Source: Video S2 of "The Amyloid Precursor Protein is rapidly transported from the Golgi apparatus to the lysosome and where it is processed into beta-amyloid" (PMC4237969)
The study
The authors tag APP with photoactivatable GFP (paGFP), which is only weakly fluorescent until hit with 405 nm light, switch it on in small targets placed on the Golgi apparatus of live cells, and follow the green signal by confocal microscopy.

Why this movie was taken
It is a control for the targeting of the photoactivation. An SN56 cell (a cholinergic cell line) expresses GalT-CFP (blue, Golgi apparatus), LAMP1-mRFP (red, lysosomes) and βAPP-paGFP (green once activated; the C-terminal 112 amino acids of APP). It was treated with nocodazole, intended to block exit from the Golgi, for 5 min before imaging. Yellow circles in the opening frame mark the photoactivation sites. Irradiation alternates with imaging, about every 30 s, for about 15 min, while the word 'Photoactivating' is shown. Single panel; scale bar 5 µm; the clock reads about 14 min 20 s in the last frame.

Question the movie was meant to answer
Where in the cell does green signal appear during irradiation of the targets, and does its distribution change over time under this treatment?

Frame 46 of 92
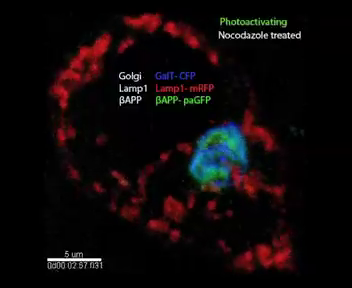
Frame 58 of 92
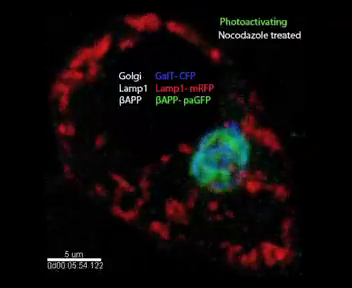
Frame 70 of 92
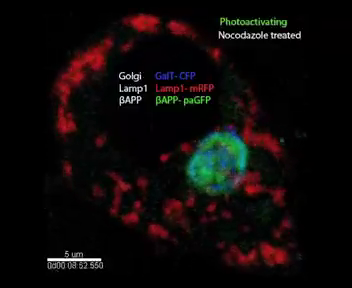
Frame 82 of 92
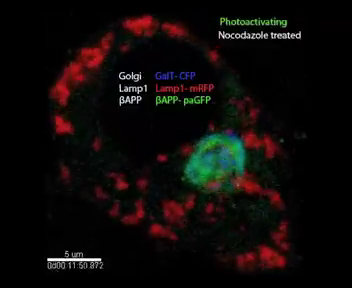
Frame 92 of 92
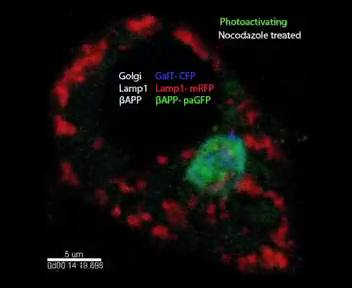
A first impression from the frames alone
A GalT-positive, sometimes LAMP1-positive knob stays poor in activated βAPP while the adjoining Golgi fills. Seen: from about 6.5 min a small blue to magenta knob sits at the upper end of the Golgi and never takes on the green or cyan of the Golgi beside it, even after 14 min of pulses. It still looks strongly GalT-coloured late, although GalT-CFP in the whole Golgi fell to about half (earlier notes). Inference: repeated local 405 nm pulses can also bleach CFP, so they act as an unplanned test of continuity. Membrane connected to the irradiated Golgi should gain paGFP and lose CFP, while a disconnected piece should do neither. The knob may be a separated Golgi fragment, an early step of nocodazole dispersal, or GalT in an endolysosome. The notes do not describe it, and it bears on how far mixing extends.

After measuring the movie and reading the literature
Some small Golgi pieces mix slowly
In one nocodazole-treated cell a small tip of the Golgi keeps its own marker and gains less laser-activated APP than the rest; pieces in three other cells behave at least partly alike and one does the opposite, so poor mixing is likely but not proven.

What could not be tested comes first: whether the tip is physically connected to the Golgi. These are compressed, single-plane colour movies without a deliberate bleach of the main body or a no-pulse control.

Seen: in this one cell, one small upper tip stays bluer than the Golgi as activated APP fills it. It protrudes about 0.4-0.5 µm beyond the green outline and begins as a green-poor corner in the first minutes, not at 6.5 min. After allowing a 0, 1, 2 or 3 pixel channel shift (fitted value 1.5), its green/blue ratio is lower than every sampled rim position in 21, 21, 20 and 14 of 22 time points. Its GalT falls 15% while the Golgi body's falls 40%. It does carry some green, perhaps blur. True LAMP1 labelling is not shown: separate red dots sit just above it.

The proposed logic is that poorly connected membrane should gain little APP and lose little CFP. I followed six untargeted pieces in five cells, including this knob. Five of six kept GalT better than the main Golgi. Only two, dot A in S9 and the upper piece in S6, also stayed clearly low in green; this knob and S9 dot B were intermediate; S7's piece gained over half the Golgi's green. The sixth, a lobe in S8, went the other way: it turned fully green and lost 38% of its GalT while the main body lost 4%. In untreated S3, separate-looking pieces also fill with green, but several were targeted. So looking separate in one plane does not show isolation.

Inferred: poor exchange with the irradiated Golgi is the best explanation, about 50% for this knob and 75% for the S9 dots. A connected APP-poor subdomain, registration and blur, or focus could still explain the knob. Pulses as the cause of CFP loss are supported in S9, where loss stops with the pulses, but S8's nearly unchanged main body does not fit. Nocodazole is not needed, since S6 and S7 lacked it.

The source figures of this experiment (2e-f, 5b) and the stills in Figure 4 and Figure S3 were opened. The paper mentions GalT-CFP photobleaching but, in the passages read, not these pieces. Continuity within the Golgi ribbon and its loss in nocodazole are known (PMC6713163). What remains new is a small caution: in some cells a GalT-positive piece beside the target may not be fully reached by photoactivation.

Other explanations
For the main knob:
1. Connected but GalT-rich, APP-poor subdomain, about 20%. For: blue patches also lie inside the Golgi, and enzymes and cargo or transport machinery separate laterally (PMC6294550). Against: a freely connected region should lose CFP like the rest, and it lost 15% against 40%.
2. Misregistration, blur and colour compression, about 15%. For: a 1-3 px offset exists, and at 3 px the strict test falls to 14 of 22. Against: the lower-quartile test holds in 22 of 22; a global shift does not make GalT persist.
3. New or unbleached membrane moving into focus, about 10%. For: the Golgi drifts and reshapes; single plane. Against: the corner can be followed from early frames.
4. GalT in an endolysosome, about 5%. For: adjacent LAMP1 puncta. Against: red and blue peaks are displaced.
Early nocodazole dispersal is a sub-case of the main explanation, about 15% of the total. For: drug present, tip extends. Against: it does not leave in 14 min; S6 and S7 have such pieces without nocodazole.

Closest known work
Nearest opened: PMC6713163 (passages), Golgi ribbon review. Same: FRAP shows continuity between linked stacks (citing Cole 1996b, Puthenveedu 2006), nocodazole gives ministacks, severed stacks may stay nearby. Differs: no APP and no paired CFP-loss/paGFP-gain reading. Left as new: only that particular pieces in these movies seem to mix slowly, and that this bears on the photoactivation assay.
PMC6294550 (opened, passages): enzymes in the cisternal interior, transport machinery at the rim; supports rival 1, no continuity test.
PMC5077117 (opened, passages): same laboratory and method, APP mutants; nothing on satellites in the passages read.
PMC3605407 (search opening only): nocodazole turns the ribbon into single stacks.
The primary FRAP papers were not opened.

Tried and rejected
Against my reading: a relative-threshold segmentation gave knob GalT falling with the Golgi, 117 to 62. I prefer the peak-tracked disc (139 to 118), because that threshold scaled with Golgi brightness, but peak-tracking selects blue, green-poor pixels and so may favour the claim.
My first draft said S8 had no clear case and S6 was unusable. Both were wrong: S8 has a contrary lobe, and S6's upper piece is measurable to frame 94. S6's lower-left knob is not used (falls with the Golgi around focus changes, frames 98-104).
S7 by connected-component measure is weaker than by tracking: GalT 123 to 87 against Golgi 155 to 76, green 18 to 70 (frames 44-100).
S9 dot A before frame 40 was excluded (brightness 87, 64, then 126, probably focus); S9 frames 88 and 112 lose green for one frame; S7 frames 42-44 came before the tracker locked. Fixed objects near y 160-161 in S7 are caption letters.

